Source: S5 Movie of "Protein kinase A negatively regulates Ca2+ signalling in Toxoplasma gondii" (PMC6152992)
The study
The authors ask what the cAMP-dependent kinase subunit PKAc1 does in Toxoplasma tachyzoites, the fast-growing stage that must live inside host cells. They made a conditional knockdown line (PKAc1 cKD) in which the drug anhydrotetracycline (ATc) switches off the gene, and compare it with the parental line and with untreated parasites.

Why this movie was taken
It is one of a set of live recordings of parasites meeting host cells, with and without PKAc1. Here PKAc1 cKD tachyzoites were treated with ATc (overnight, 1 µg/mL) and put onto human foreskin fibroblasts. It is a single greyscale transmitted-light view with no fluorescent marker. The printed clock runs from -33.25 to 566.58 s, about 1.3 s per frame; what time zero marks is not stated for this movie. The scale bar is 10 µm according to the matching figure.

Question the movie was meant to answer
How do tachyzoites depleted of PKAc1 behave when they meet host cells, and does anything happen to the host cells during filming?

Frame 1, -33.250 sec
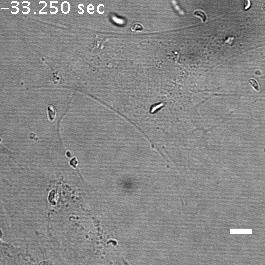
Toxoplasma tachyzoites are meeting a layer of living human fibroblasts, and the frame catches them before any host response is evident. About ten crescent or oval parasites, roughly 5-7 µm long, lie singly over or beside the host cells. The very bright ones probably sit higher, still settling, while those with crisp outlines lie nearer the fibroblast surface. The fibroblasts are so thin that they show mainly as long fine margins and as patches of granules, probably organelles clustered around the nuclei. These margins look extended and the cells flat, with no sign of rounding or retraction.

From other work, a tachyzoite glides on an actin-myosin motor, secretes adhesins from its micronemes and injects rhoptry proteins. It then pushes through a moving junction into a vacuole within roughly half a minute. Calcium and cGMP signalling drive motility and secretion, and this machinery must be shut down once the parasite is inside, then reawakened for egress. Overnight ATc should have depleted PKAc1, so the movie tests whether cAMP signalling helps set that switch, and whether the host cell survives the encounter.

One still image cannot show which parasites are gliding or attached, or whether any is already inside; I see no unambiguous vacuole.

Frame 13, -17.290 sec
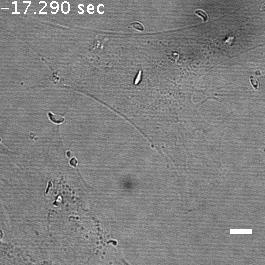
The tachyzoites are behaving in different ways, and at least one appears to be moving under its own power. The parasite beside the curved fibroblast margin held still for about ten seconds, then swung through most of a right angle and shifted a few micrometres to lie as a crescent near that margin. This sudden pivot while its neighbours stay put suggests actin-myosin gliding and renewed adhesion, so ATc treatment has not abolished motility here. The margin segment beside it fades at about the same time, perhaps because the parasite tugged the edge or the fibroblast shifted it.

The bright parasite travels about 15 µm, partly broadside. Gliding runs along the long axis, so this is more likely drift in the medium, as for the bright cells that left the field within seconds. Near the granular area, a dark rod and a bright body separate, probably two overlapping parasites. The fine fibroblast edges flicker and reshape, consistent with ruffling, but the cells stay flat. I see no clear invasion.

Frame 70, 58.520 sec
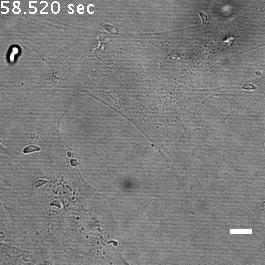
A tachyzoite has very probably invaded the central fibroblast, and time zero falls within its entry. The bright drifter lands on that cell at about -12 s and points one end into it. From about -5 to 5 s its visible body shortens from roughly 7 to 4 µm, with a rounded front and a tapering rear, as expected of a parasite sliding through a moving junction. The remnant then swings round, and from about 15 s it lies as a whole, faint oval beside the broad curved margin. Its contrast keeps falling to 58 s, which fits a body surrounded by host cytoplasm. Entry thus takes about 20 s, close to the 24-26 s measured for other tachyzoites (PMC4316648). Neither the junction nor the vacuole membrane is labelled, so invasion is read from shape and contrast. PKAc1 depletion therefore does not block entry.

The host does not respond yet: its granules, spread shape and margin stay the same for the whole time the parasite is inside.

Other tachyzoites stay outside and motile. The one by the thin looped margin glides about 13 µm in the first 13 s, then lingers while tilting and turning, and another creeps about 12 µm along the upper fibroblast margin.

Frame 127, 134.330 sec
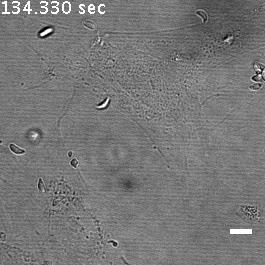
The tachyzoite that entered the central fibroblast breaks back out after barely a minute, and the host begins to change within seconds. The faint oval is still in the cell at 66.5 s. At 67.8 s a bright point emerges at one of its ends, and at 69.2 s a whole bright crescent lies there and the faint outline is gone. No other parasite arrives at that spot, so this is very probably the same one leaving, far earlier than the usual exit after replication. From other work, PKAc1 suppresses motility after invasion by restraining calcium (PMC8809380), so its loss could leave the motor and secretion running inside the host.

The host cytoplasm near the exit site turns granular from about 72-73 s, when a ring-like body also appears there, and it coarsens steadily to 134 s. The lower fibroblast does not change, so refocusing is unlikely. A membrane breach admitting calcium would fit, but nothing here reports leakage or calcium.

The freed parasite keeps standing end-on and lying down at the margin, showing active motors and adhesion without re-entry. At the far edge an already clumped group of parasites arrives from outside the field after about 92 s and settles beside the single resident one, so these parasites did not gather here one by one.

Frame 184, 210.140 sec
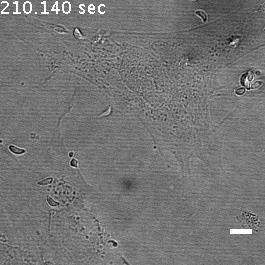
The central fibroblast, the one the parasite entered and left, is probably contracting, with its edge pulling in between points that still hold the substrate. From about 170 s concave arcs are clear between thin strands on its far side, and by 210 s its granules are coarser and a curved outline, probably part of the nuclear edge, shows within the cell. The lower fibroblast, which parasites also touch, keeps much the same granules around its nucleus and the same texture. The response therefore stays confined to one cell, which argues against a focus change or a general effect of the medium. Rising calcium driving actomyosin contraction after damage to the plasma membrane would fit, but nothing here shows leakage.

The tachyzoites still probe without evident stable entry. The one on the lower granules reappears, standing end-on at 171 s and lying as a crescent by 198 s, so its fading was not lasting internalization. The parasite that left the central cell loses its bright contrast but stays visible, pivoting just beyond the retracting margin. Three others barely move. The distant cluster shifts by several micrometres as a unit after 198 s, suggesting its parasites adhere to one another.

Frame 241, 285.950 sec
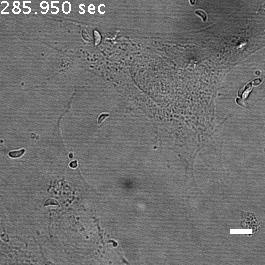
The central fibroblast is now clearly retracting. Granules on the parasite-pair side move roughly 10 µm toward the cell body, and the star-shaped spot follows by about 6 µm, mostly after 222 s. The far edge becomes more concave and the granules pack more densely. Refocusing cannot produce such directed displacement, so contraction is now the better reading. Actomyosin tension probably overcomes the peripheral adhesions; calcium entry through damaged membrane could drive this, but no lysis is visible.

The two tachyzoites along that margin travel about 10 µm in the same direction while changing posture, so the shrinking host may be carrying them as well as their own gliding. On the lower fibroblast, the perinuclear ring becomes irregular and one crisp parasite fades into it between about 261 and 273 s. This could be entry, but earlier fading reversed, and no constriction or vacuole is clear. The parasite near the curved margin keeps pivoting, and the distant cluster opens from a rosette into a chain without separating, supporting mutual adhesion.

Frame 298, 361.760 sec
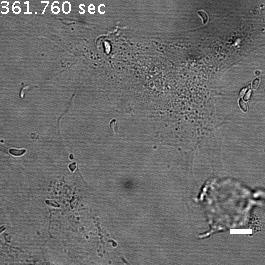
The central fibroblast moves from contraction toward disorganization. Its probable nuclear edge fades after about 323 s, its fine granules give way to sparser, rounder ones, and from about 340-350 s a patch of bright bodies begins to show where the nucleus should lie. Swelling or fragmenting organelles after calcium or osmotic imbalance would fit, as would membrane leakage that lets the nuclear contents stand out, though neither is measured. The adhesion-like spot at the retracting side ends its inward shift, so the cell has probably lost much of its pull there.

A granular body roughly 20-25 µm across drifts in from about 299 s at 2-3 µm/s and turns as it goes. It is probably a loose cell or a large piece of one with projections that could be torn retraction fibres, but it was not seen detaching and cannot be tied to the parasites.

The tachyzoite that left the central cell stays put as the body passes above it, implying adhesion, and keeps pivoting. A second crescent reappears among the lower granules by 336 s; if it is the one that faded, that was not stable entry. The distant parasites rearrange but stay together.

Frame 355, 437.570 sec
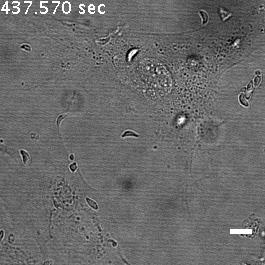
The central fibroblast now looks severely injured. The bright bodies over its nucleus become more distinct, a sharp oval rim forms around them from about 390-400 s, and by 424 s the nucleus, about 15 µm across, is set off from the surrounding granules. The bodies are probably nucleoli or condensed chromatin. That look commonly follows membrane permeabilization, when soluble cytoplasm leaks out and contrast at the nucleus rises, though rounding could contribute and no leakage is measured. The lower fibroblast keeps its granular nuclear region and spread outline, so severe injury is still limited to the cell that was entered and left. Micronemal PLP1, the pore-forming protein used in egress, could have opened that cell: in other work, triggering micronemes at low pH made invading tachyzoites wound host cells through PLP1 (PMC4223073). Whether it acted here is a guess.

The tachyzoites remain motile. One glides about 15 µm to the thin looped margin by 400 s, then lingers there; another leaves its neighbour and moves about 12 µm toward the central nucleus. A parasite on the lower fibroblast merges with the granules around its nucleus, without a clear vacuole. The loose body drifts out of the field by about 412 s.

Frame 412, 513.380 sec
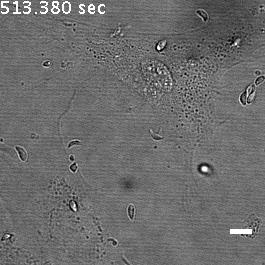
The central fibroblast has probably passed from active contraction into a static, damaged state. Its nucleus stays sharply outlined in the same place, with bright bodies inside, and the rounded granules stay spread beside it without further directed retraction. Loss of ATP and tension after membrane leakage would explain this, though a pause in contraction would look similar and nothing here measures leakage. The lower fibroblast shows no such change: it stays spread, with no retraction or sharp nuclear rim.

The tachyzoites keep moving while their hosts stay still, so this is no longer passive carriage. One skirts the central nucleus for about 13 µm, one follows the thin looped margin, and another glides about 18 µm off the lower fibroblast, fastest at the start. The parasite that merged with that cell's perinuclear granules stays dim there, apart from a bright tip around 457-464 s, until a whole bright crescent appears in the same place at about 507 s. A second short entry and exit is possible, but so is lying flat against the cell, because the host granules do not react. Another parasite dims on the upper margin and is lost by about 485 s, without a visible vacuole. Persistent motility without a lasting stay inside a host fits a failure to switch off calcium-driven gliding.

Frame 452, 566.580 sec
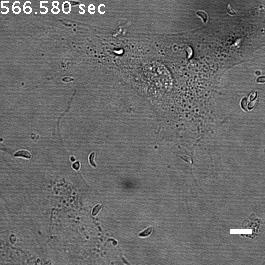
The tachyzoites are still gliding as the recording ends, on hosts that no longer visibly respond. One rounds the central nucleus for about 13 µm. The parasite below this cell moves about 17 µm away in a stepwise path, tipping nearly end-on at 531 s and lying down again by 540 s. The one on the lower fibroblast fades between about 523 and 531 s, then regains a crisp outline and leaves the nuclear region by roughly 10 µm, so fading here did not lead to stable entry. In the cluster, the parasite at one end comes away from the others from about 521 s and ends a few micrometres clear of them, so their mutual attachment is not permanent.

The central nucleus stays fixed and outlined, with rounded granules beside it, supporting lasting damage over a brief pause, though death is not proven. The lower fibroblast remains spread. One brief entry and early exit, repeated contact and active motors without a lasting vacuole suggest that PKAc1-depleted parasites remain in a motile, secretory state, probably from unchecked calcium signalling. Micronemal PLP1 could explain why the entered host was injured, but this movie measures neither calcium nor secretion.

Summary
Tachyzoites glide with an actin-myosin motor and secreted adhesins, invade, then must quieten calcium-driven motility and secretion. After ATc these parasites still glide, tilt and pivot to the end, and one very probably invades.

The key sequence is at the central fibroblast. A parasite lands at about -12 s, shortens as it pushes in between about -5 and 5 s, and by about 15 s lies as a faint oval beside the curved margin. It stays there, with the host unchanged, until 66.5 s. At 67.8-69.2 s a bright crescent emerges from one end of the oval and the oval vanishes. From about 72 s the host cytoplasm coarsens near the exit site. By 286 s the curved margin is gone and the cell is retracting. Bright bodies show over its nucleus from about 350 s, a sharp rim from about 400 s, and both persist to 566 s, probably as lasting damage. The lower fibroblast, also touched by parasites, stays spread and keeps its texture.

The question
The movie largely answers it. A PKAc1-depleted tachyzoite can enter, but leaves after about a minute and stays motile, and the host it entered then collapses (compare 0, 17, 58, 69, 134, 286 and 566 s). No other clear, lasting entry is seen. The exit precedes the first visible host change by a few seconds, so leaving may have torn or finished opening the membrane. In companion recordings, an entered parasite of the untreated line and an ATc-treated parental one stay inside for about five minutes in hosts that stay spread, which argues against ATc or entry alone. In another ATc-treated PKAc1 cKD recording, the host begins to contract while the parasite is still inside, so exit is not required for collapse to start. This movie cannot prove the cause, because junction, vacuole, membrane integrity and calcium are not labelled and only one such event is seen.

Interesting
1. Only the entered host collapses, so damage may need a parasite inside rather than contact, perhaps through micronemal PLP1. In a companion recording of ATc-treated PKAc1 cKD parasites lacking PLP1, the host with an entered parasite stays spread for about eight minutes. Confidence is moderate, with few recordings. Test with an impermeant dye and an invasion marker, scoring touched and entered hosts with and without PLP1.

2. Granulation (about 72 s) precedes clear retraction (about 134-286 s) and the sharp nuclear rim (about 400 s). A small leak may first admit calcium and drive contraction, with wider failure later. The order is secure here, the mechanism speculative. Test with a host calcium reporter, impermeant dye, calcium-free medium and a myosin inhibitor.

3. A group of parasites arrives already clumped after about 92 s, settles beside a single one, and rearranges for minutes before one end parasite comes away after 521 s. Incompletely separated siblings or excess surface adhesin could hold them together. The attachment is likely, its cause unknown. Test by counting clusters with and without ATc, mixing two labelled lines, and blocking microneme secretion.

